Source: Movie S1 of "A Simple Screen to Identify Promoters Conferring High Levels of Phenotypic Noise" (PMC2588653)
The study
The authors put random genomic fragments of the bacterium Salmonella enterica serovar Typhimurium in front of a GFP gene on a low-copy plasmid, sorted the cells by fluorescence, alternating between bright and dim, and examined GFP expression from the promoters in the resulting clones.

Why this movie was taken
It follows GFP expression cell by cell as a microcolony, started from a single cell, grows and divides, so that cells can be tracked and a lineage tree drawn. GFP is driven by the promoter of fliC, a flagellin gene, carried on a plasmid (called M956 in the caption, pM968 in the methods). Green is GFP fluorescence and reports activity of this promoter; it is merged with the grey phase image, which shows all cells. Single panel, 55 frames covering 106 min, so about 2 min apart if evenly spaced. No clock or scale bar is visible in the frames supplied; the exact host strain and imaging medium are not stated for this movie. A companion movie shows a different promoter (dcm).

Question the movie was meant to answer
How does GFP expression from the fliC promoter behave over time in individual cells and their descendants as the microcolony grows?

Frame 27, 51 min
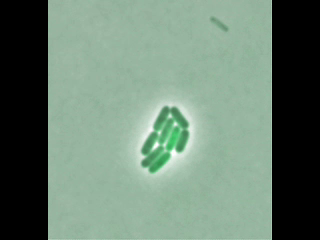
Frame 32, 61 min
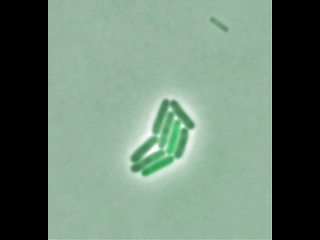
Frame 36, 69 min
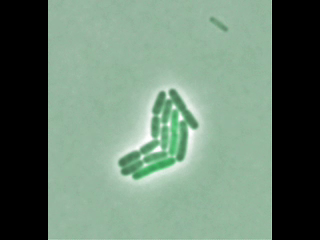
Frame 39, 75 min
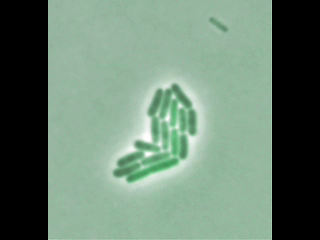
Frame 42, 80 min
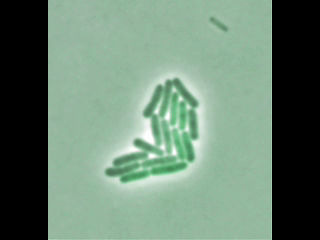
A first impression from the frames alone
The fliC promoter fires in separate family-wide pulses against a fading background, and one lineage fires twice. Seen: most cells fade as they grow, but three families gain GFP while lengthening. The outer lineage brightens, fades to moderate brightness, then brightens again along the lower edge about 40-50 min after its first rise began. Inference: the promoter switches off and on again within about two generations, so this is not a single random loss of an on state. Known: fliC sits late in the flagellar cascade, under FliA and FlgM. The background mentions neither pulses nor repeat firing. Three events in one colony cannot give a rate, and plasmid copy number or focus could contribute.

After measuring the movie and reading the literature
Flagellin promoter rises twice in one cell line
In one Salmonella microcolony where most cells simply dilute GFP left from a bright founder, a few sister families make new GFP from the flagellin promoter, and one of these lines does so twice about 45-50 minutes apart with much weaker or no production in between.

One thing first: this movie cannot show that the promoter goes fully silent between bursts. That needs a bleaching rate, raw GFP and a reference colour, none of which exist here.

Salmonella builds its flagella through a gene cascade, and fliC, which encodes flagellin, is switched on late. The founder here is bright, and most descendants fade as they grow. Do some families make new GFP, and does one do so twice?

They do. The lowest cell divides at about 42 min and 2 of 2 daughters brighten while lengthening. In one, L2, total signal more than doubles by 55 min, from 774 to 1874. For the next 33 min its family nearly triples in length while brightness halves. From about 92 min all 4 final L2 descendants rise again, to a total of 11752 by 104 min. A second family, R2, rises from about 81 min.

How quiet is the interval? With the first baseline the total is flat. With a lower baseline, closer to the isolated non-green cell, it creeps up 20%. That rate is about a seventh of the first burst's and far below the second's, so the two-step shape holds at all five baselines tried. But a never-firing clade and L1 lose total signal at the first baseline. If that is bleaching, L2's level total hides continuing synthesis.

A claim in my first draft has been withdrawn: that the sister L1 does not fire again. L1's descendants rise late too, more weakly, and in at least two cells the profile peaks inside the cell, which neighbour glow does not easily explain. The later rises have not ended when the movie stops, so only the first is seen to finish.

Daughters act together. In L2's late rise, fitted onsets are 91.1 and 92.5 min; in R2, 81.3 and 81.5. Sister synchrony and the uniform dcm colony speak against plasmid partition. Focus distorts three late frames but does not create the rise.

An upstream flagellar event in the mother, passed to both daughters, fits these facts. It is inference; nothing upstream was imaged.

The source paper plots both rises in its lineage tree but describes only rapid appearance of high and low cells and 'switching'. E. coli flagellar promoters are known to pulse repeatedly, and Salmonella fliC is known to be bimodal. This is a real instance of a known behaviour. What is left as new is the short return time and sister synchrony, from one colony with three events, which gives no rate.

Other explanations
(a) Modulation, not off-on: weak continuing synthesis then a stronger phase. About 35% and the main rival. For: +20% at baseline 8, and if the dark clade's loss is bleaching then L2's flat total needs ongoing synthesis. Against: the interval rate is at most about a seventh of the first burst at baseline 8; no bleaching estimate exists.
(b) Plasmid copy-number jump or uneven partition, about 10%. For: low-copy plasmid, no reference colour. Against: uneven partition should make sisters opposite, but they rise together; dcm, captioned as the same plasmid, is uniform; chromosomal fliC is as noisy as plasmid fliC.
(c) Focus, scaling or overlay artefact as sole cause, about 3%. For: defocused bright frames 49, 50, 53. Against: better-focused frames rise too, background is steady, other cells in the same frames stay dark.
(d) Bistable YdiV/FliZ switching, compatible with the main reading; explains on and off states but not by itself a return within about two generations.
(e) Colony-edge effect: L1 fired in the interior and the left and top edges stayed dark, though all events fell in one half of the colony's lineage, which three events cannot interpret.
(f) Genetic phase variation: disfavoured by its rate, 10^-3 to 10^-5 per division, and by the phase-locked strain.

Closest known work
Nearest opened: PMC13716390, E. coli in a mother machine: class 2 on-off-on intervals of 3-16 h and a fliC (class 3) reporter; it cites Kim et al. 2020 for alternating on and off states in class 2 and 3 promoters. Same: discrete late-flagellar bursts with repeat firing. Different: species, device, longer intervals. Left as new: a Salmonella fliC example with a return in about 45-50 min and daughters rising together, in one colony. Kim et al. 2020 itself was not found or opened.
PMC4173784 (opened): Salmonella single-copy fliC and flhB fusions, bimodal; hysteresis (measured on flhB) needs YdiV and FliZ. Same promoter and organism; population distributions, no lineages in passages read.
PMC7909444 (opened): Salmonella fliC::mCherry time-lapse, cells switching to OFF after a few divisions; no repeat firing in passages read.
PMC5809477 (opened): model of Salmonella flagellar expression after division; no single-cell lineages in passages read.
PMC4138020 (not opened, abstract opening): Salmonella virulence genes by time-lapse; different genes.

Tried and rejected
Automatic segmentation split and merged crowded cells, so families were measured on hand-placed axes with 1 px jitter. Screen-blend correction gave the same L2 shape; plain green-minus-red was kept because red falls where green rises, suggesting an opacity overlay. After the first draft, three checks were added. Baseline sensitivity and a dark-clade control weakened 'no synthesis' in the interval. Cross-cell profiles removed the claim that L1's late rise is only glow. Onset fits supported sister synchrony in two families; L1 and L2 onsets were not fitted. Rejected: focus or scaling as sole cause, edge effect. Nine searches found no Salmonella repeat-firing paper, among open-licence titles and abstracts only.

